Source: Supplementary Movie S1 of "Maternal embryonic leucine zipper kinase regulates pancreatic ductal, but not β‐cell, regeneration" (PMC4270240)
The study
The authors examine what MELK does in the response of the adult mouse pancreas to injury, and use the human pancreatic ductal adenocarcinoma line Panc-1 to test its role in cell movement in culture.

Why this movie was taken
It is one of a pair of scratch assays, one with cells carrying MELK shRNA and one with cells from the same clone carrying a scrambled control shRNA. The caption does not say which is which; by the order in the text, S1 is probably the scrambled control, but this is unsure. The lentivirus also expresses nuclear mCherry (red), marking infected cells; grey is transmitted light. A confluent layer was scratched in a line with a 10 µl pipette tip. The single view appears to be stitched from four tiles. The methods state 10 min intervals for 21 h, but the printed clock runs from 0 to 4100 min. A scale bar is drawn; its label is not legible.

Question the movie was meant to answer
How do the cells at the scratch edges and behind them behave over time, and does the cell-free gap change?

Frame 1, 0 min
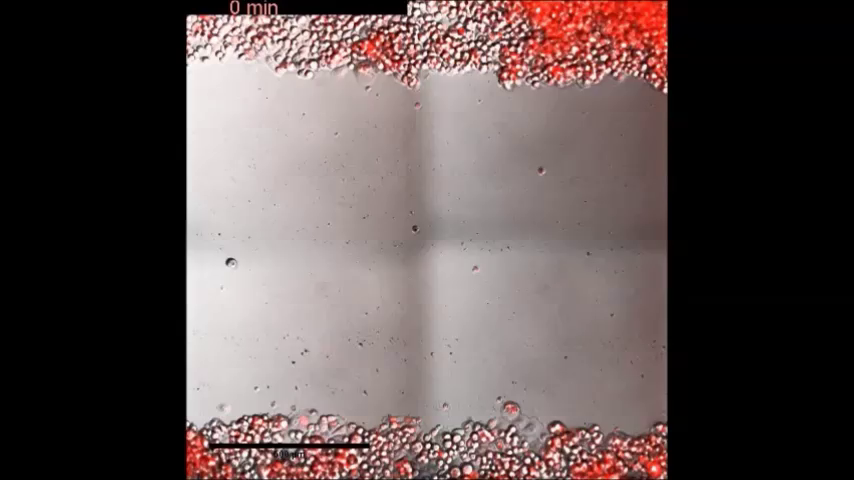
The system is a crowded sheet of Panc-1 cells, a human pancreatic carcinoma line, that has just lost a strip of neighbours to a pipette tip. In other scratch assays, cells at such a free edge lose contact restraint on one side, extend actin-driven lamellipodia, grip the substrate through new integrin adhesions and pull forward, while cells behind follow, spread or divide. The experiment asks whether this depends on MELK, a kinase linked to proliferation and migration. These cells carry either MELK shRNA or, probably, the scrambled control, and mCherry reports infection, not MELK activity.

At time zero the two fronts have barely begun to respond. Most cells are small, rounded, refractile and tightly packed, perhaps piled up in places, so they probably have little room to spread. The edges are ragged, as expected from mechanical tearing, and only a few cells at the lower edge look flattened, with thin skirts of cytoplasm on the bare substrate. The gap holds only scattered rounded cells and fragments, probably left by the scratch. mCherry is very uneven, strongest in one dense patch behind the upper edge, which suggests variable expression or stacked cells. The gap is many cell diameters wide, so closing it would demand sustained migration, not spreading alone.

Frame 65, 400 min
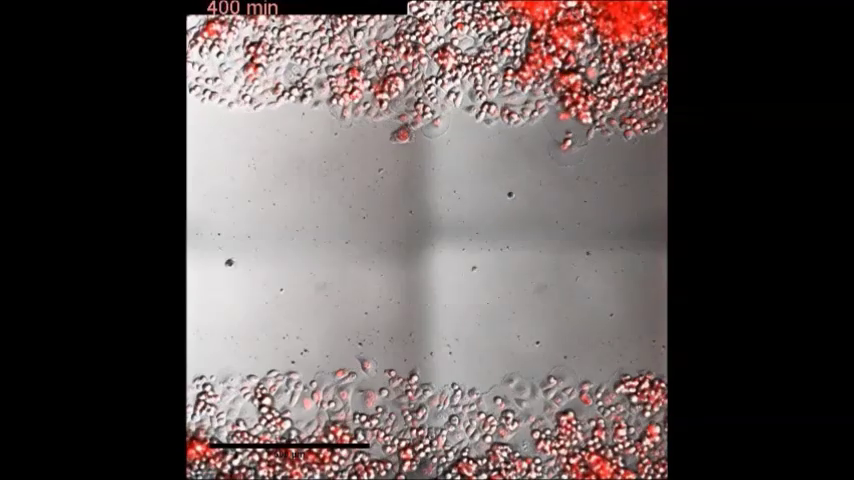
Both wound fronts are now advancing, and the packed sheet behind them is loosening and flattening into the space they open. The edges start to move within the first couple of hours and keep going at a fairly even pace, narrowing the gap by roughly a quarter. Many small, round, refractile cells near the fronts have become flat and polygonal, earliest at the lower edge, so part of the advance is probably stored crowding released as spreading, alongside crawling.

Some front cells extend broad, thin fans onto bare substrate, most clearly one ahead of the upper edge. These are probably lamellipodia, driven by actin polymerisation and held by new adhesions. Most cells advance as a loose, continuous front, with only a few pulling ahead. The dense mCherry patch shrinks and breaks up, which fits cells dispersing, though bleaching could contribute. One rounded cell in the gap shifts several cell diameters to the upper front and docks there by about 190 min, still round, so a loosely attached cell can rejoin its neighbours. The other rounded bodies do not spread, so closure comes from the edges. Division cannot be judged here.

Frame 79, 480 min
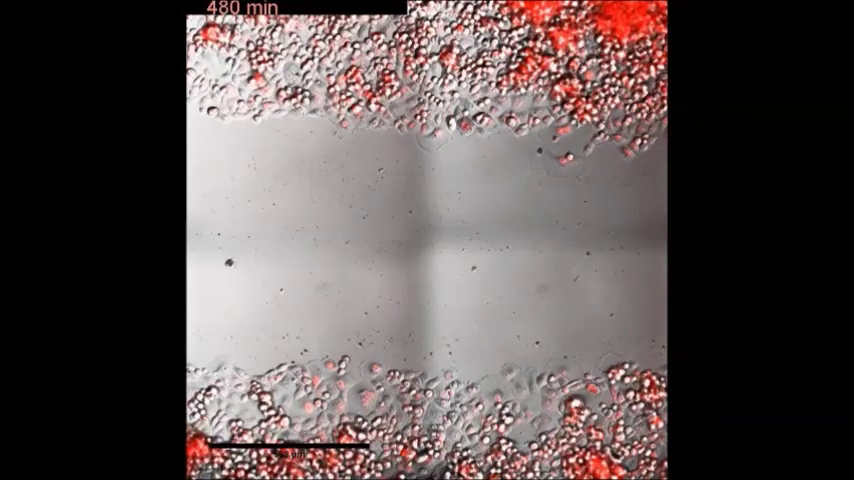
Both fronts keep advancing as cohesive sheets, and the gap narrows by roughly another tenth. More cells just behind the upper edge are now broad and flat, so crowding there is probably still being relieved by spreading, later than at the lower edge.

Single cells move on their own terms. One mCherry-positive cell separates from the upper front, crawls several cell diameters along it through bare space, then rejoins the edge by about 450 min. Its motility machinery evidently works without neighbours, but its direction is not set simply by the wound. Its return suggests that contacts with neighbours can re-form, though adhesion molecules are not labelled. The fan ahead of the upper edge is more directed: its leading edge and two mCherry-positive pairs behind it, a small one near the tip and a brighter one closer to the sheet, move forward in step, consistent with protrusion and adhesion coupled to contraction. Which pair owns the fan is not clear. At the lower edge, the sheet catches up with a leading cell.

Another rounded body shifts toward the upper front without spreading, so it may be loosely attached and drifting.

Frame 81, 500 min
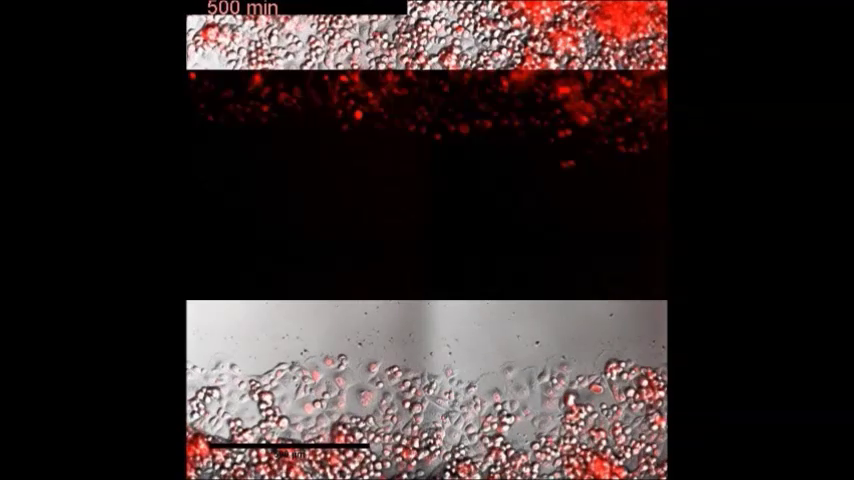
The culture probably behaves much as before: 20 min is short for these cells, and the lower sheet stays cohesive, flat near its edge and crowded behind, with only slight forward change. Transmitted light is missing across the middle of the view, so the blackout is not cell loss, and the upper margin and its lamellipodia cannot be judged here.

With mCherry alone, infected cells are seen right up to the upper front, many of them dim. Cells carrying the construct therefore take part in the advance rather than being confined to the dense patch behind it, although uninfected cells are invisible here. The paired mCherry signal of the fan-shaped leader lies slightly farther into the gap, which supports its cell body still following its protrusion. The pair could be two nuclei or two close cells. One compact, bright cell stands out just behind the front, but fluorescence alone cannot show whether it is dividing, dying or simply expressing strongly.

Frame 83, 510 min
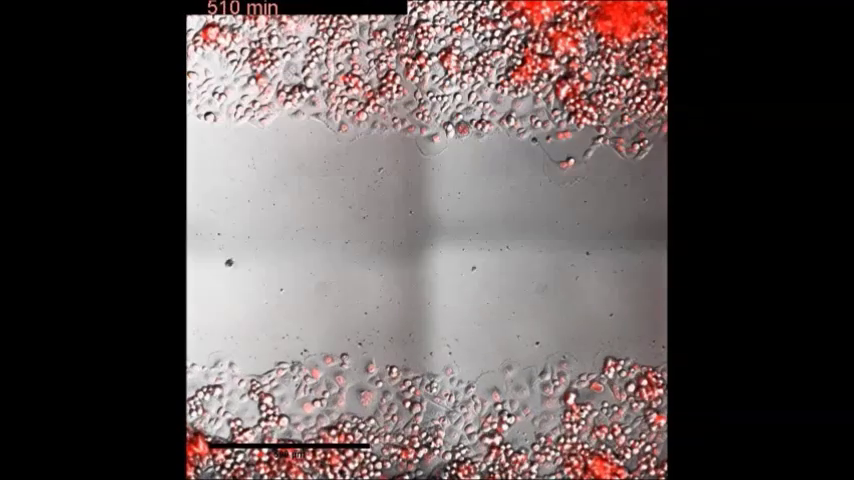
The upper front was still intact and motile through the blackout. With transmitted light back, its margin is continuous, and several cells along it hold thin, broad lamellae over bare substrate. Neither edge moves measurably in these 10 min, as expected for cells that need hours to cross a few cell diameters.

Shape can now be matched to mCherry. One dim nucleus at the upper front belongs to a flat leader with a wide lamella ahead of it, so infected cells are among those leading. The compact, bright cell just behind is rounded and refractile. Some of its brightness may come simply from its thickness, so mCherry intensity is a poor guide to expression here. Rounding would fit mitosis, weak attachment or early death, and one frame cannot separate these.

The fan keeps its leading edge ahead of the small mCherry-positive pair near its tip, and thin margins run back from it on both sides to the sheet, enclosing a second, brighter pair. The fan is therefore still polarised into the gap. It may be one large veil belonging to the brighter cell, with the small cells near its tip, or a leader still tethered to its neighbours.

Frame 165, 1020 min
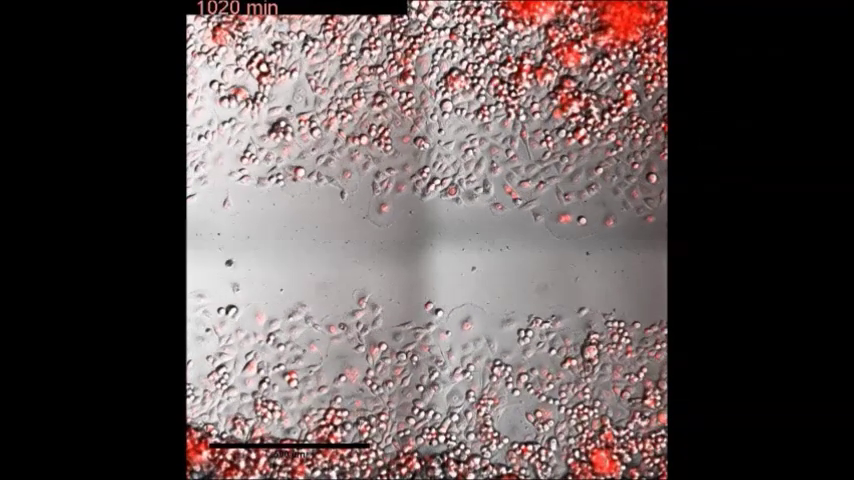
Both sheets keep closing the wound by crawling as well as spreading: the gap falls from about two thirds to about 30% of its starting width, at the same absolute pace as before. The broad veil ahead of the upper front may belong largely to the bright mCherry-positive pair behind it. Until about 820 min its side margins enclose that pair, which keeps a constant distance from the leading edge. The two small cells near the tip, one rounded and one flatter, then part, and after about 930 min the flatter one shifts mainly sideways. By about 1000 min a single arc of lamella lies just ahead of the bright pair. The small cells may therefore have ridden on the veil rather than driven it, although a handover between leaders is also possible. The bright pair's signals stay together, suggesting one large binucleate cell or tight neighbours.

Another mCherry-positive pair several rows back follows at a similar speed, so follower cells translocate too. The belt of flat cells behind the upper front becomes much deeper, but rounded clusters further back persist. Behind the lower front, a bare opening appears between clumps by about 850 min. Rounded doublets near that front could be recent divisions, but none is resolved.

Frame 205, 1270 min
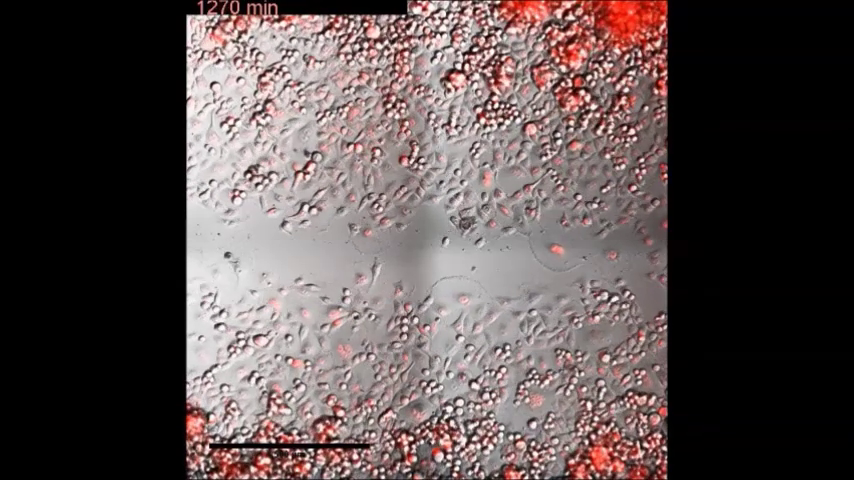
Both sheets keep crawling inward at the same steady pace, cutting the gap to about an eighth of its starting width; their protrusions nearly touch in places, but the wound has not closed. The movement reaches well behind the margin: a large, flat cell several rows into the lower sheet, whose mCherry lies in clustered spots (probably a multilobed or fragmented nucleus), advances about as far as the front. The lower sheet is therefore translocating, not just stretching at its edge.

Three broad-lamella leaders, two above and one below, hold their fans ahead of mCherry-positive nuclei, so polarity can persist for hours. The bright pair is still inseparable, strengthening the binucleate reading. Another upper-front cell crawls alone, mainly along the margin, before apparently rejoining it by about 1200 min.

One cell at the upper front divides: a smooth, refractile sphere, single until about 1190 min, is two bodies by about 1200 min, and these flatten side by side by about 1280 min. Chromosomes are not resolved, but one cell becoming two that both re-adhere is what mitosis and cytokinesis would produce. Proliferation therefore adds cells near the front while it migrates. Rounded clusters persist behind, so crowding remains uneven.

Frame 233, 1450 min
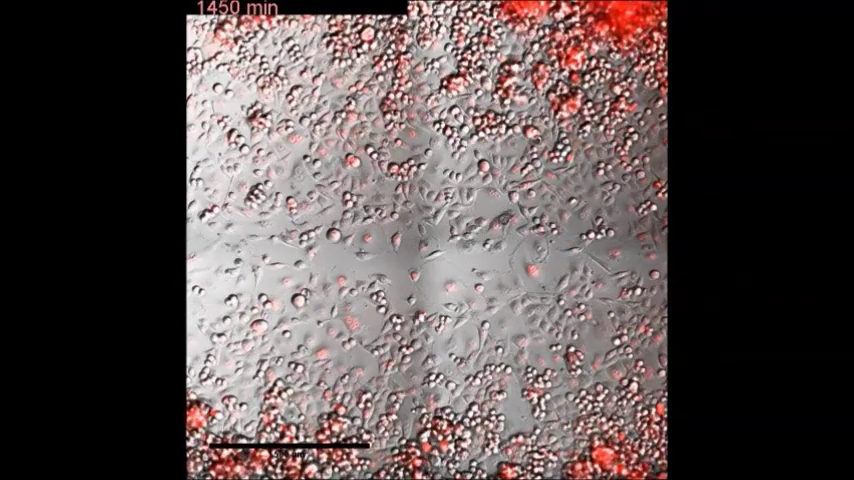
The wound is passing from front advance to bridging: single cells and small chains from both margins now occupy much of the space, and on one side the two populations are separated by little more than a cell length. Bare pockets remain, so closure is incomplete, and the margins have loosened rather than meeting as two sheets.

Leaders diverge. The mCherry-positive pair crawls further into the gap, but also along it, and its broad lamella swings toward the side, so it is probably re-steering. The other upper leader hardly moves, while a neighbour appears to pass it. A lower spindle-shaped cell extends a long process by 1320 min, which is not maintained.

Rounding is more evident. One upper-front cell becomes a large, smooth sphere between about 1360 and 1420 min, and an mCherry-positive follower also rounds up. Mitosis is plausible, as is weakened adhesion; neither visibly divides. The lower cell with spotted mCherry keeps advancing, so followers are still translocating.

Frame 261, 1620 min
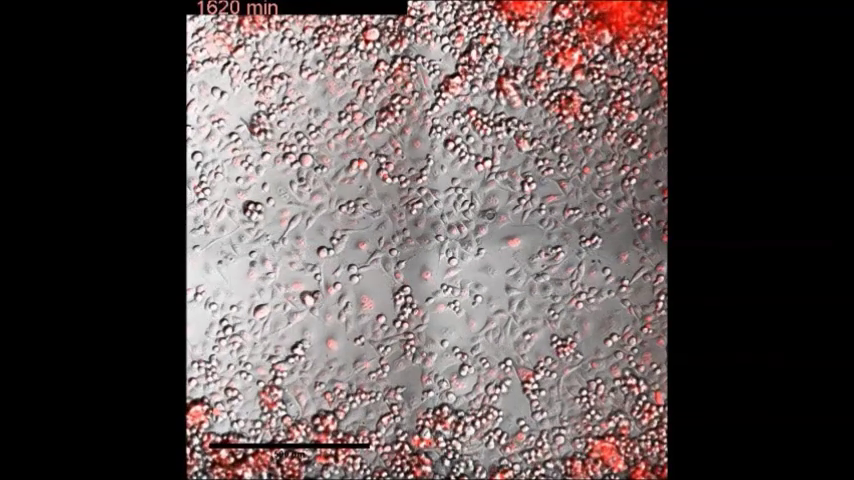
The wound has passed from bridging to mixing: cells from both sides now interleave where the gap was, and no continuous bare corridor or two distinct margins can be traced. Bare pockets remain, especially around the large spread cells, so the strip is populated but not sealed into a sheet.

As opposing cells approach, the leaders change behaviour. The mCherry-positive pair stops advancing by about 1480 min and moves steadily back toward its own side, while lower-sheet cells fill the space beyond it. The lower leader shifts mainly sideways. This resembles contact inhibition of locomotion, though I infer that from movement alone. The lower cell with spotted mCherry still advances.

A cell in the bridging zone divides in the open: a spindle-shaped mCherry-positive cell rounds up by about 1500 min, stays a smooth sphere for about 40 min, then cleaves into two touching bodies by 1550-1580 min, one of which soon flattens. Cells in the gap are therefore proliferating as well as migrating. The larger smooth spheres behave less clearly. They turn lumpy and irregular between about 1500 and 1570 min, then look smaller; abnormal division, blebbing and neighbours piling on all remain possible. Nearby, a loose group of rounded cells tightens into a ball, suggesting strong cell–cell cohesion.

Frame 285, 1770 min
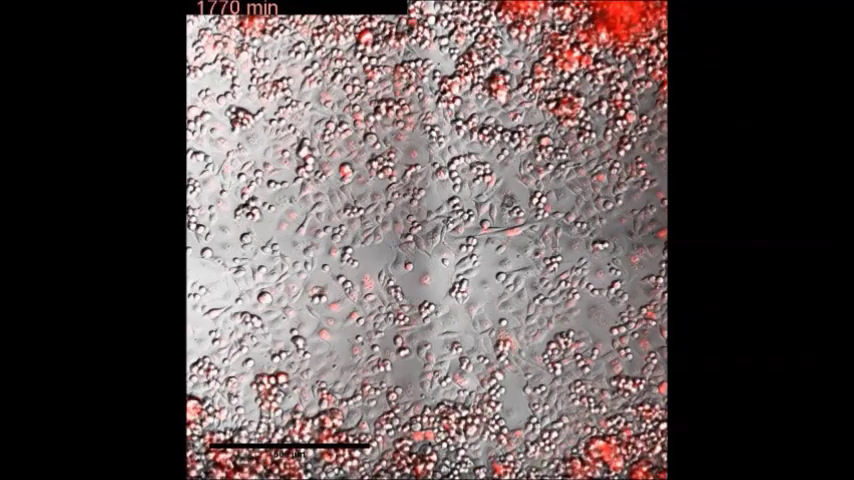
The former gap is being reorganised rather than closed further: flat polygonal and spindle cells fill in below the old upper front, but bare pockets persist in the strip. An opening within the lower sheet even lengthens slightly, perhaps because cohesive cells beside it pull into clumps.

The mCherry-positive pair continues back toward its own side. By about 1700 min a long, thin process lies along it, and its broad lamella is no longer evident; if the process belongs to the pair, it has probably traded fan-like protrusion for a spindle shape in a more crowded setting. The lower cell with spotted mCherry still advances, so crowding has not stopped every cell.

In the upper sheet, two touching large spheres give way to a lumpy cluster between about 1670 and 1700 min, again favouring blebbing or clumping over mitosis. A lower-sheet sphere stays smooth and undivided throughout while moving with its neighbours, so ordinary mitosis is unlikely; arrest or weak adhesion remain possible.

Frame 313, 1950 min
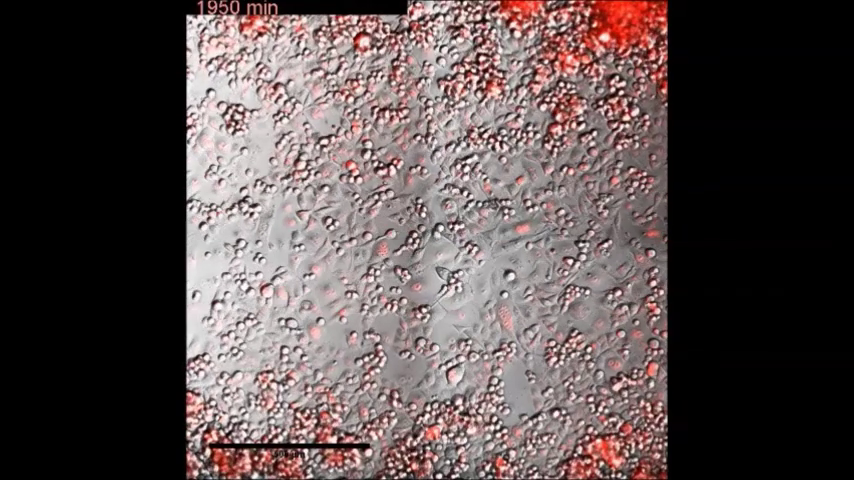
The former gap keeps filling with mixed cells: a broad, flat cell with thin margins now covers part of the central bare pocket. The opening in the lower sheet does the opposite and grows by about a third, so local closure and local opening go on together. The lower cell with spotted mCherry crawls on into the upper cells' territory, while the former leader pair nearly stops retreating and shifts slightly sideways. The thin process beside it is gone by 1950 min, as a slim mCherry-positive neighbour at its end moves off, so it may have been that cell's.

A second large cell with spotted mCherry is uncovered in the lower sheet. It looked thick and lumpy because small rounded cells sat over it. As these pull away as a chain between about 1780 and 1800 min, a flat, elongated cell with many separate spots is left, and it creeps forward. Spots of the same kind were already visible in this cell beside the opening hours earlier, so they were not formed in this interval. A multilobed, fragmented or multinucleate nucleus is likely, but its origin is not seen.

Another mCherry-positive cell, with patchy signal while flat, contracts into a thick teardrop by 1950 min. The smooth lower sphere remains undivided. The sudden rearrangement at 1800 min is a misplaced image tile.

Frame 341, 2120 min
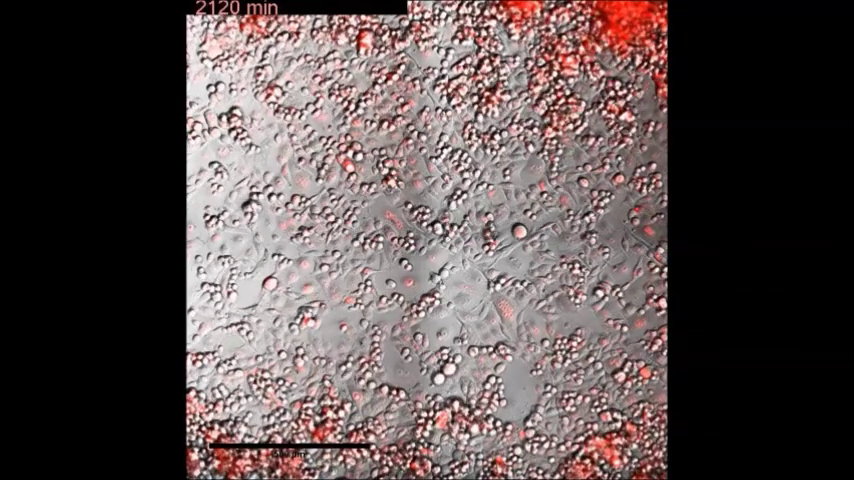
Several large mCherry-positive cells now round up, probably entering mitosis, while the strip around them is remodelled by crawling. The former leader pair stops migrating and draws in by about 2040 min, then becomes one smooth sphere. Its two signals merge into a diffuse glow inside a single outline, which strongly supports a binucleate cell. Nuclear envelope breakdown would release nuclear mCherry this way, though thickness and blur could contribute.

The lower teardrop becomes a sphere by about 1960 min and keeps that shape to about 2050 min. It then turns irregular at once, with several lobes at 2060-2080 min, and two large round bodies lie together there by about 2100-2120 min. This is a good division candidate, but smaller cells lie over it and chromosomes are not resolved. Another flat cell nearby rounds, then turns lumpy by about 2070 min; abnormal mitosis and blebbing both remain possible.

The lower cell with spotted mCherry keeps crawling into upper-sheet territory, with its signal stretched lengthwise. Bare pockets persist, and the lower opening grows by roughly 40% as it rounds, so cells beside it are drawing away rather than filling it.

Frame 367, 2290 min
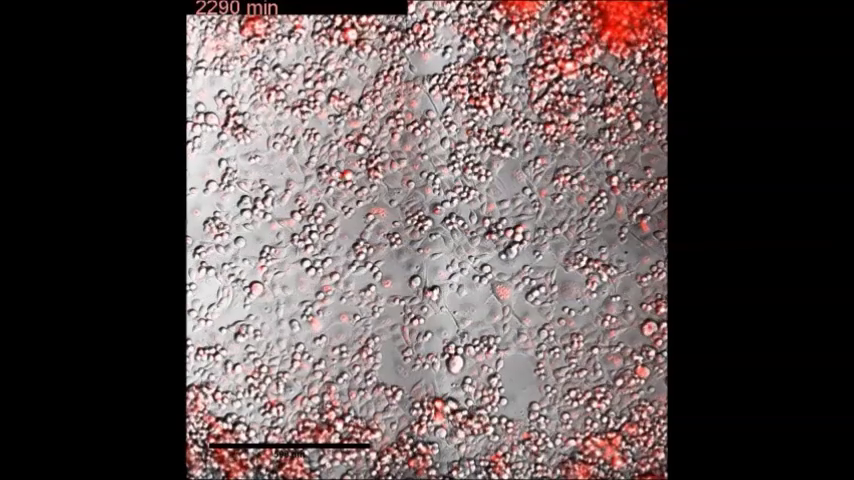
Rounded mCherry-positive cells now cleave, though not always into lasting daughters, while flat cells keep remodelling the former gap. The former leader pair's sphere stays smooth to about 2150 min, is cleft at about 2160 min and is several separate round bodies by 2180 min, at least two of them mCherry-positive; about three lie clustered there at 2290 min. Rounding for an hour or more that ends in rapid cleavage favours division, possibly multipolar in a binucleate cell, over blebbing, although small neighbours add to the cluster.

The division candidate in the lower sheet fares differently: its two large bodies touch until about 2180 min, become one larger smooth body by 2190 min and stay that way. A regressing cleavage furrow or fusion would fit, as would two cells overlapping; membranes are unlabelled. Another mCherry-positive cell nearby becomes a conspicuous large sphere by about 2260 min.

Both cells with spotted mCherry still creep toward the upper side, so fragmented nuclei, if that is what they are, do not abolish motility. Rounded cells gather in clusters over the flat layer, through aggregation or proliferation. The lower opening stays bare and is, if anything, slightly larger.

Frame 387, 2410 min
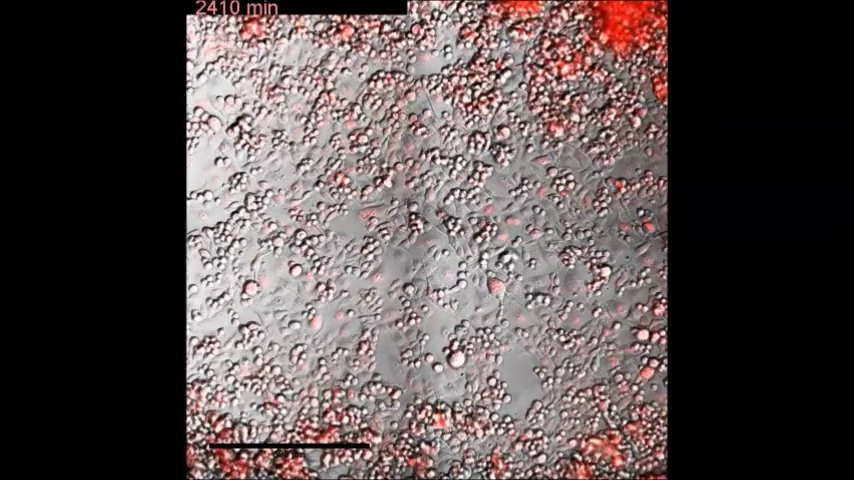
The former leader pair has divided: where its sphere cleaved, three flattened mCherry patches, one of them double, lie apart by about 2340-2360 min and persist at 2410 min. Daughters re-adhering after mitosis explain this better than blebbing death, and more than two nuclei from one binucleate cell would fit a multipolar division, although crowding makes each identity uncertain. Other rounded cells behave differently. The large smooth cell in the lower sheet stays undivided, while a large mCherry-positive sphere near the side margin gives way between about 2290 and 2340 min to a row of three or four mCherry-positive bodies.

The second cell with spotted mCherry stops looking flat: between about 2370 and 2410 min it draws in to a thick teardrop, ending many hours as a spread, crawling cell. It could be entering mitosis or simply losing adhesion. The other spotted cell stays flat and now crawls mainly sideways rather than deeper among the upper cells.

Small rounded cells around it gather into chains and clumps, and bare pockets persist, so cohesion and crawling are still rearranging cells without sealing the layer.

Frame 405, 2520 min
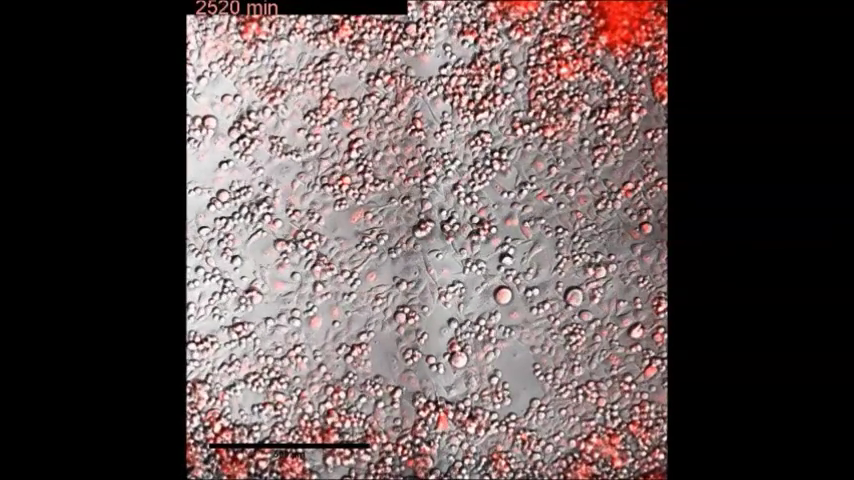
Several large mCherry-positive cells are rounding up close together in time, while slow crawling continues around them. The second cell with spotted mCherry finishes the change it began as a teardrop, becoming a smooth sphere by about 2470 min and staying undivided to 2520 min. Its spots give way to a more even glow, as nuclear envelope breakdown would produce, although thickness could blur them too. This favours mitotic entry over simple detachment, but chromosomes are not resolved.

A neighbouring lower-sheet cell, flat with diffuse mCherry, becomes another large sphere between about 2450 and 2470 min and also stays whole. The older smooth sphere beside the lower opening still does not divide. Near the side margin, one mCherry-positive body is a large smooth sphere by about 2440 min and looks notched from about 2460-2470 min, which could be a small cell lying on it, blebbing or abnormal division.

The other spotted cell remains flat and creeps sideways into a bare pocket. The lower opening persists and is slightly larger, so local migration is still not sealing the layer.

